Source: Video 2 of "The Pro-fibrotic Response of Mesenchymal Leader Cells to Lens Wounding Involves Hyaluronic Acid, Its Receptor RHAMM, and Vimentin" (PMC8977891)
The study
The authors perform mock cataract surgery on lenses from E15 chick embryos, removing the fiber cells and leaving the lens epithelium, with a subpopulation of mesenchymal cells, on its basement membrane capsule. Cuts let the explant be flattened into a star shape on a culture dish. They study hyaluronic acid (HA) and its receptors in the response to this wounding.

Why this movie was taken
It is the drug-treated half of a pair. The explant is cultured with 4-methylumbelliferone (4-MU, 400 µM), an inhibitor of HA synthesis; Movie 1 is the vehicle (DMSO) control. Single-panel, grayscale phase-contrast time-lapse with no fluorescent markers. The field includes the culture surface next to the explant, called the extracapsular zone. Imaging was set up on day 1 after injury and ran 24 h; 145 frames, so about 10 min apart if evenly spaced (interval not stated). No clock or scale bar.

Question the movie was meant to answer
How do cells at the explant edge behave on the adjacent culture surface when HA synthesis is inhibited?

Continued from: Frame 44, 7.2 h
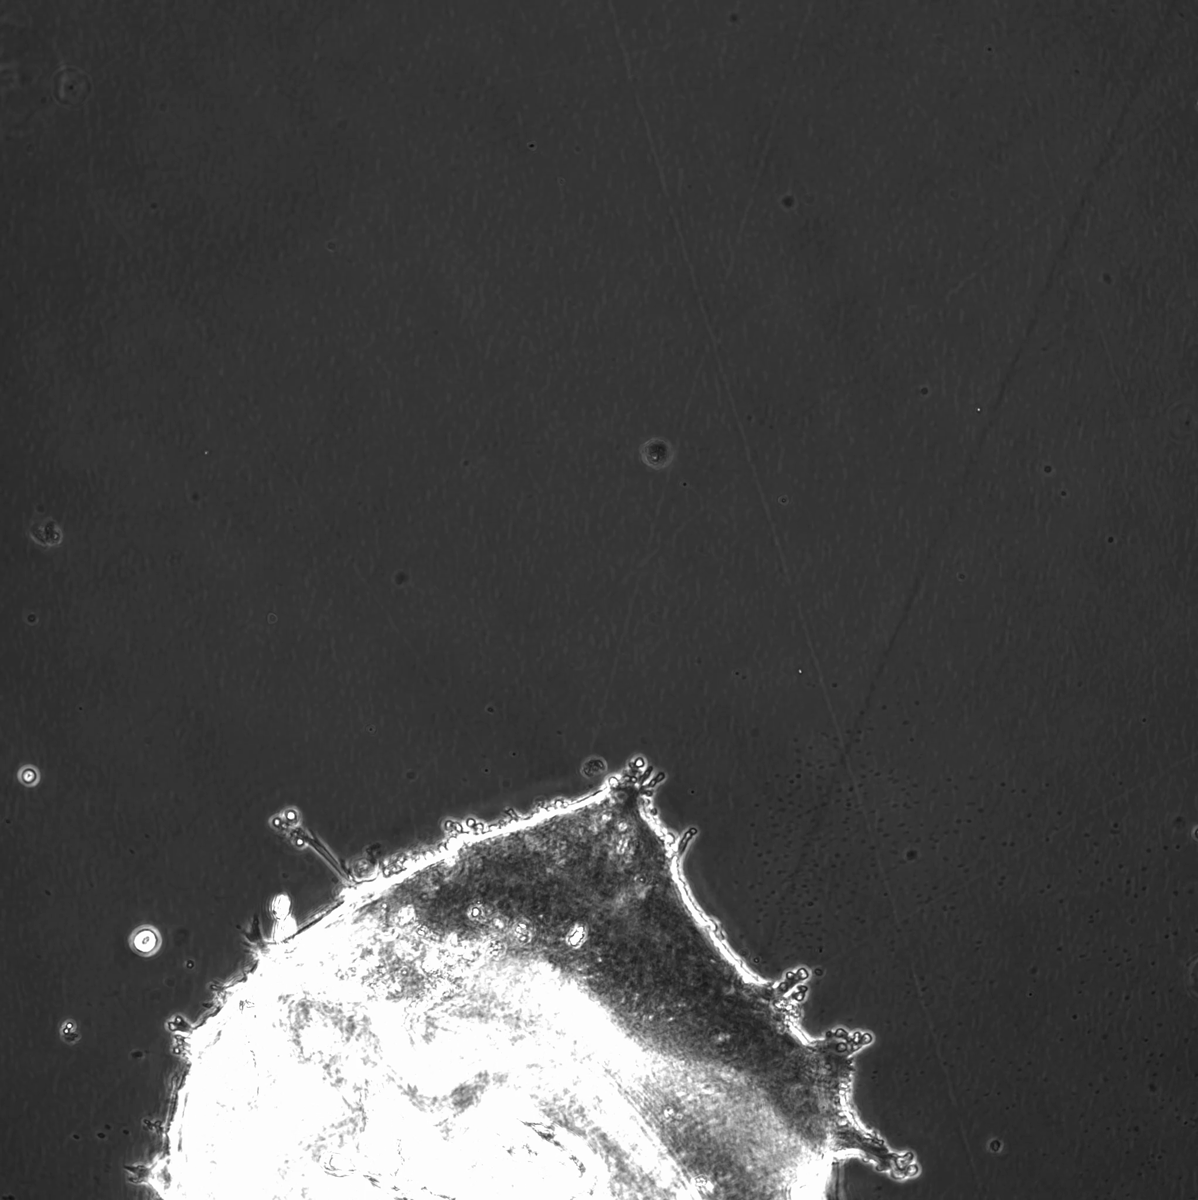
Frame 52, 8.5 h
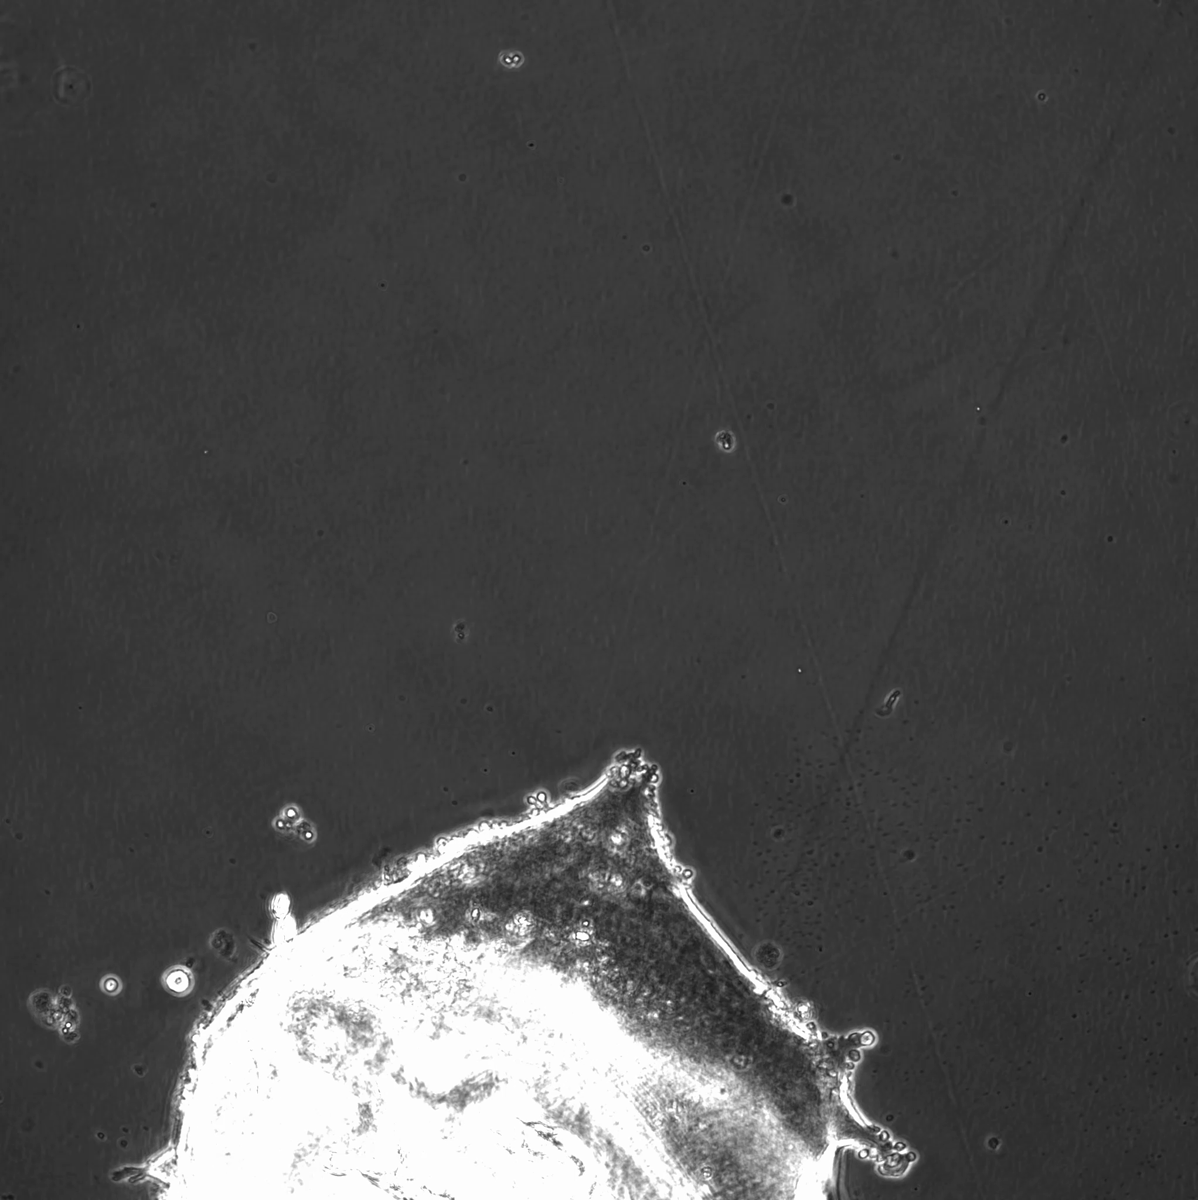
The edge cells keep extending processes, but these fail before they can draw the sheet outward. On the upper flank, the long process beside the rounded cluster shortens away from it at 7.5 h, reaches back by 7.7 h, pulls off again by 7.8 h and is gone by 8.0 h, while the cluster stays put. Contact this intermittent suggests the process was sampling the cluster rather than gripping it.

Nearer the tip, short stubs appear from 7.3 h and one lengthens into a thin process by 8.0 h. It bends the margin into a corner, so it probably bears load, yet it shortens by 8.2 h and is gone by 8.3 h, and the margin has sprung smooth. Loss soon after loading again suggests that contraction beats immature adhesions, although ordinary protrusion turnover could look the same.

The flank between the tip and the lower corner also loses its beaded protrusion and straightens by 8.5 h, leaving the tip and lower corner as its main holds, both crowded with rounded cells or blebs. The new bodies on the dish drifted in; no cell has visibly migrated free.

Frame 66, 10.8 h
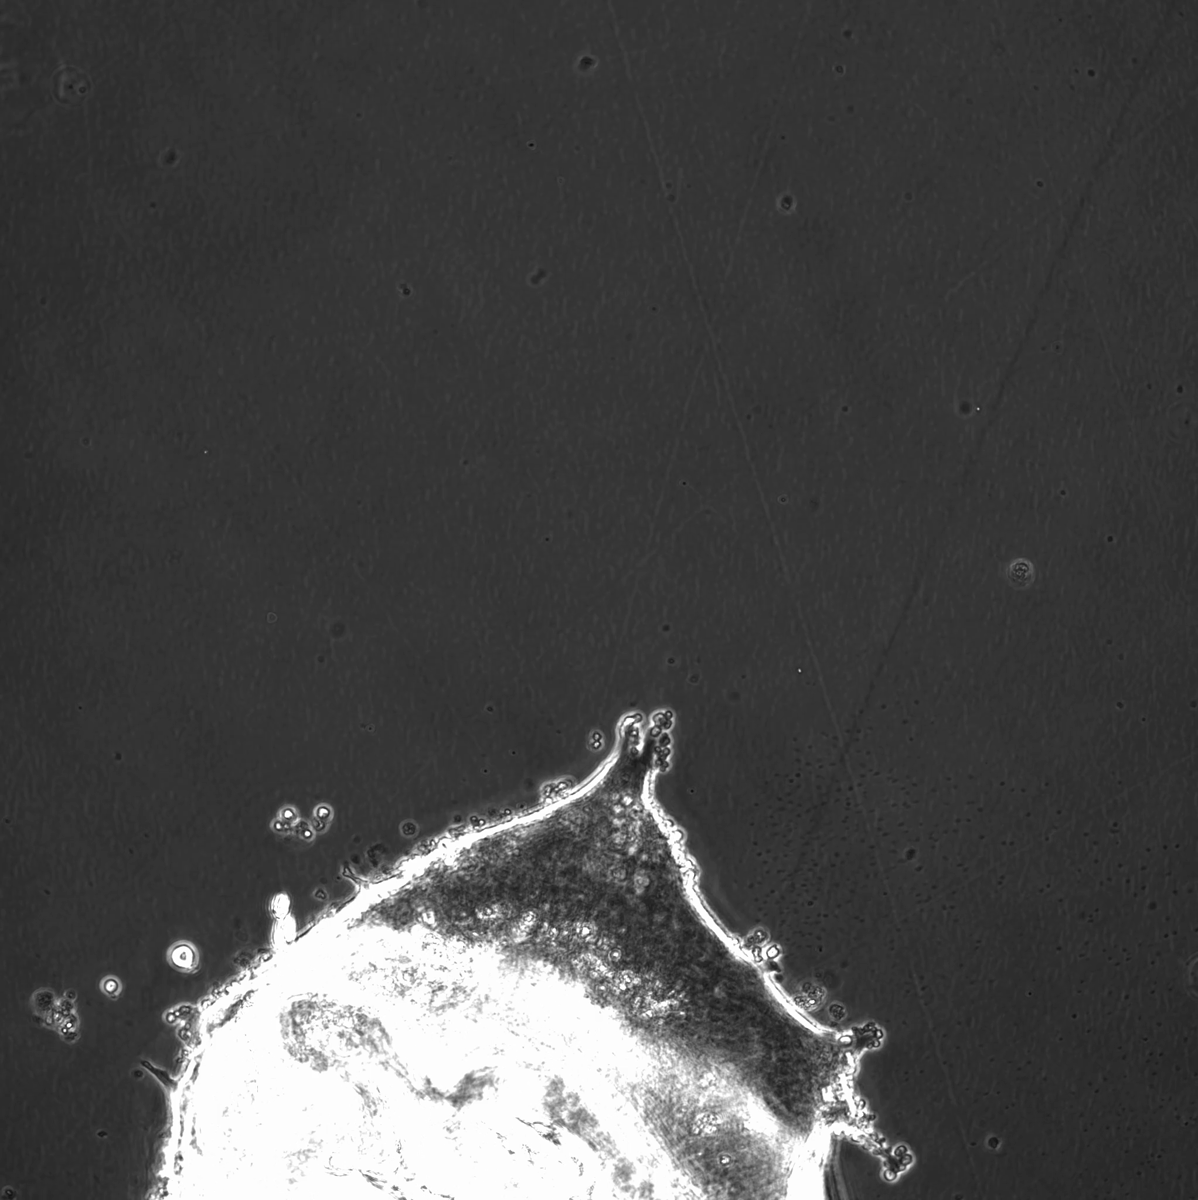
The tip cells are now pulling the explant margin farther outward, adding to the smaller gain the tip has held since about 3 h. The tip forks by 8.8 h, then advances mainly between 9.3 and 10.0 h. It holds that ground to 10.8 h as two prongs, with a narrow neck of thin tissue drawn in behind. The flanks curve inward below it, so the prongs probably bear load, although the rounded cells or blebs along them suggest incomplete spreading.

On the flank toward the lower corner, the margin now kinks at a new mid-edge hold, dividing one long arc into two; some of the rounded bodies beside it drifted in. The lower corner keeps both holds. On the opposite flank, cells lose the lowest process and extend others higher up, while a short spike on the upper margin at 9.7 h is gone by 10.0 h.

Anchors can therefore persist for hours in 4-MU, softening my emphasis on adhesion failure. The cell cluster beyond the upper flank gained a body that apparently drifted in; no cell has visibly migrated free.

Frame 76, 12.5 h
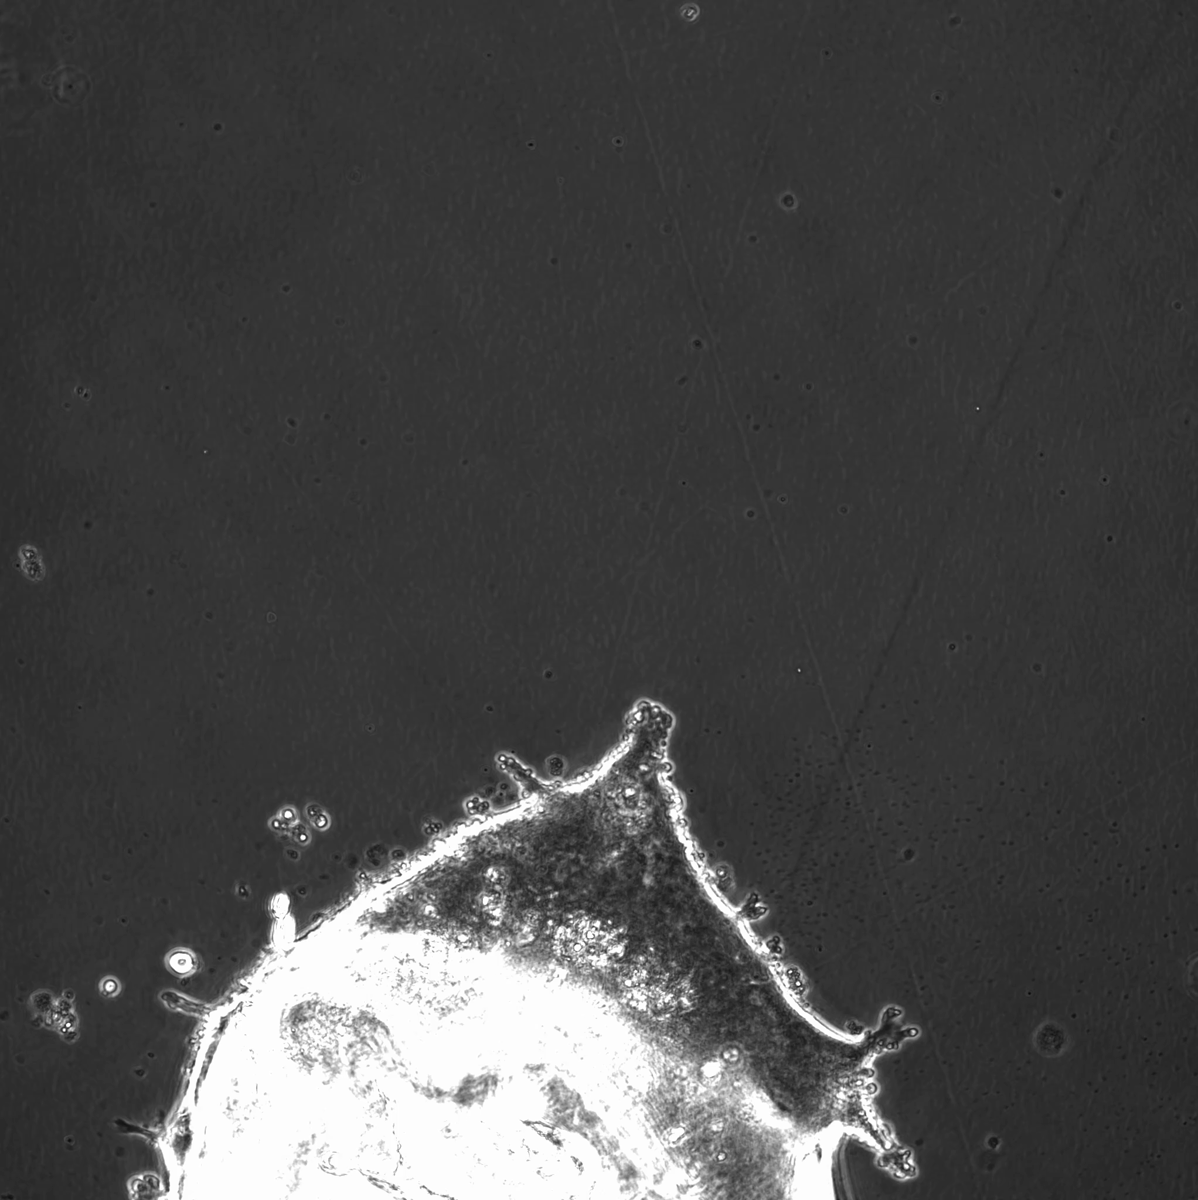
The cells are keeping their two strongest holds, the tip and the lower side corner, while anchors between them still form and fail. At the tip, the two prongs converge and by 12.0 h form one blunt, beaded knob that keeps the ground won earlier and edges slightly forward. The cells probably closed the gap by spreading or by being drawn together under tension. At the lower corner, cells keep both contacts, and between 12.2 and 12.5 h they push the upper one out as a forked process, with the margin following a little.

The flank between these holds loses its mid-edge anchor. A branched process there draws the margin into a point by 11.7 h, but both are gone by 12.0 h, leaving one long arc, as expected if contractile tissue recoiled from a failed contact. On the upper flank, short spikes come and go until one lengthens and bends the edge into a corner by 12.5 h. Protrusion and local anchoring thus continue in 4-MU, but no cell has visibly migrated free.

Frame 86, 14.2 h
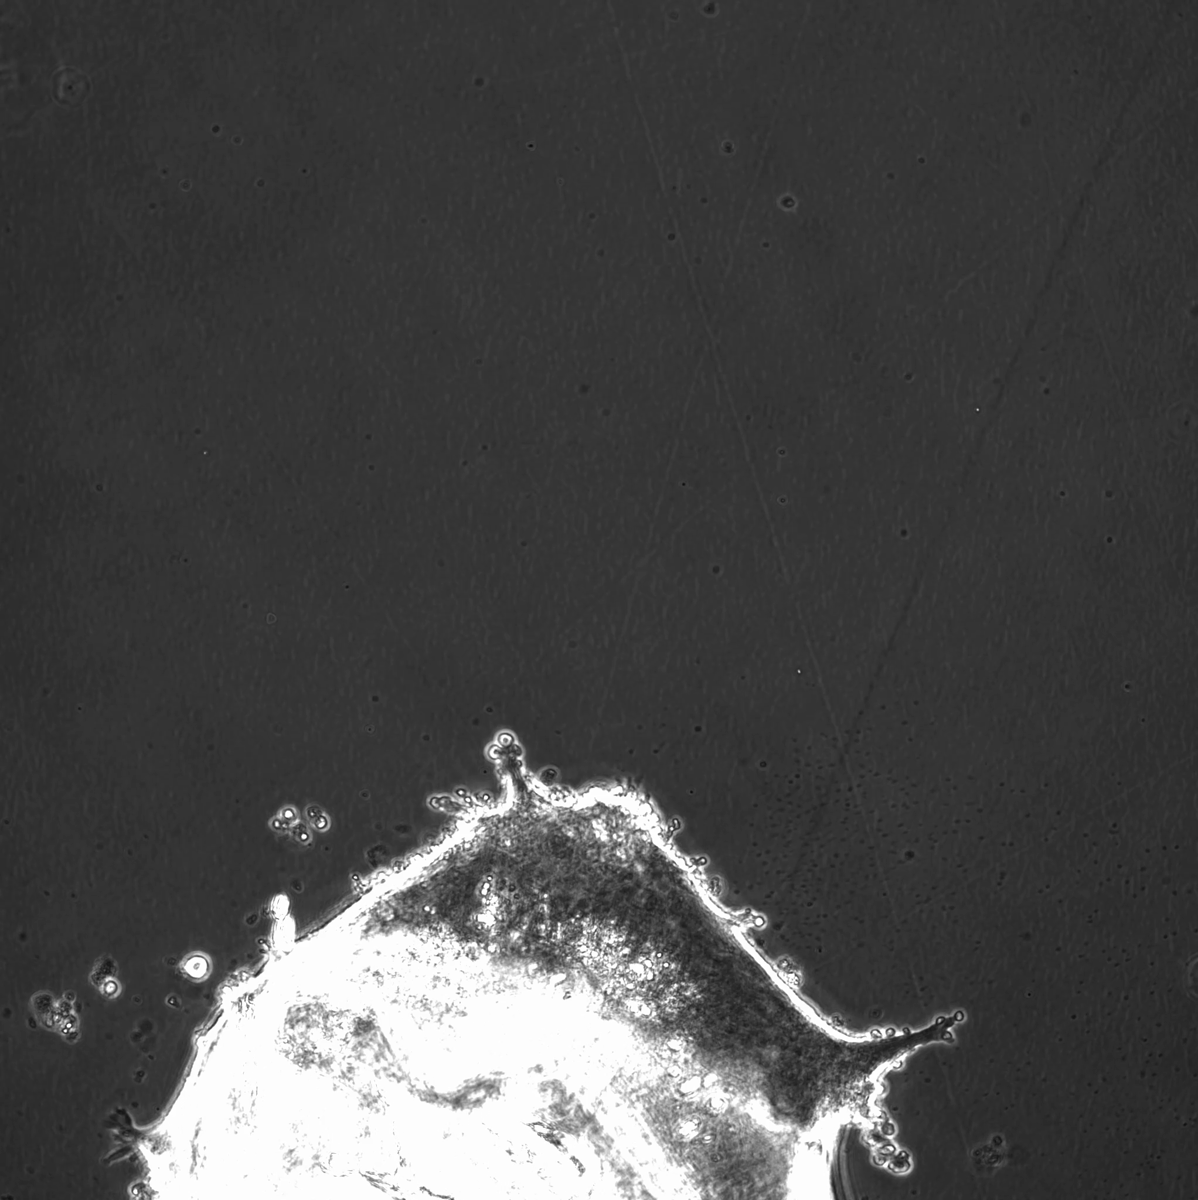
The tip has lost its hold, and the cells there give up all the ground they had won, including the gain kept since about 10 h. The beaded knob narrows from 13.0 h, perhaps as contacts thin out, but still stands at 14.0 h; by 14.2 h, within about one frame interval, it has recoiled into a blunt, ruffled edge. The adjoining flank flattens at the same time, good evidence that its inward arc was tissue stretched between anchors. Hours of persistence therefore did not make this anchor secure, so I was premature to group it with the lower corner as a strongest hold.

The load probably passes to neighbours. On the upper flank, cells widen the new corner into a stalk capped by rounded cells or blebs, now the most forward point. At the lower corner, the forked process becomes a long, dark taper by 13.2 h, shortens until about 13.8 h and is out again, with sheet tissue drawn into its base, by 14.2 h. A thin mid-flank process shoots out at 13.0 h but is gone by 13.3 h. Extension still works in 4-MU, but no cell has visibly migrated free.

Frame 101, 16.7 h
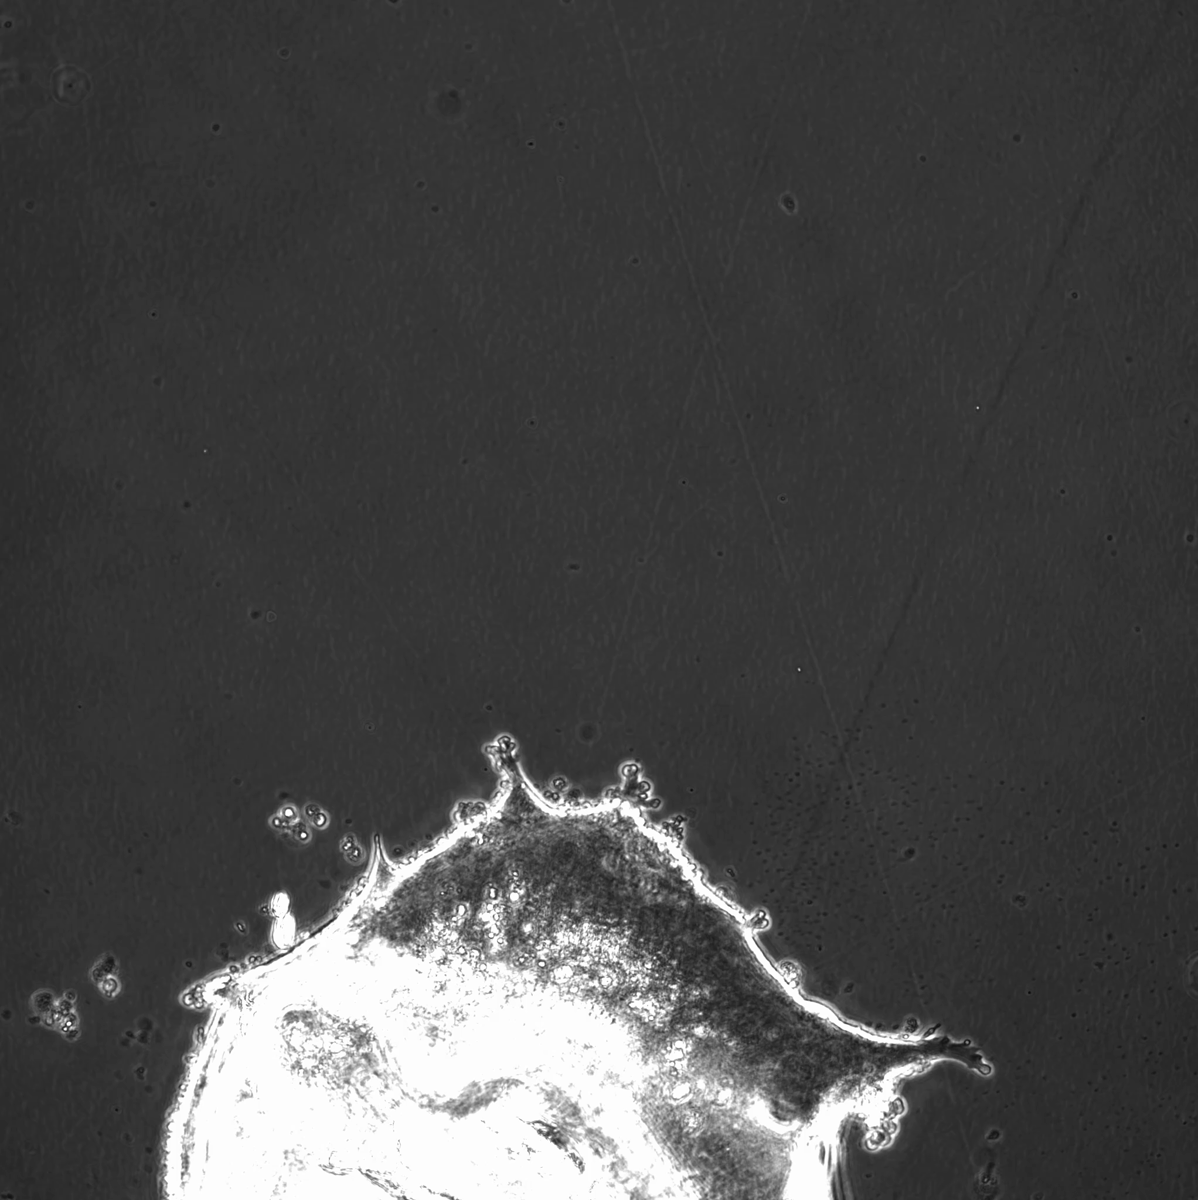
The lower side corner is now the explant's most dependable hold. Its cells keep the long taper throughout and push it a little farther out by 16.7 h, with sheet tissue filling its base. The second contact beside it shortens, so the load is probably concentrating on the taper.

The upper stalk also persists, but its rounded cap barely advances. By 16.3 h the margin between it and the old tip sags inward while a clump of rounded cells rebuilds a small corner there, consistent with tension between two holds. On the flank toward the lower corner, two spikes appear by 14.7 h; one lengthens by 15.0 h, then shrinks to a stub, bending the edge only slightly. The opposite flank loses its dark lower anchor between 15.3 and 15.8 h and straightens, leaving a corner higher up. A thin spike nearby persists from 15.8 h and bends the margin.

Two bodies cross the dish toward the explant, too loosely to be outgrowth. Still no cell has visibly migrated free in 4-MU.

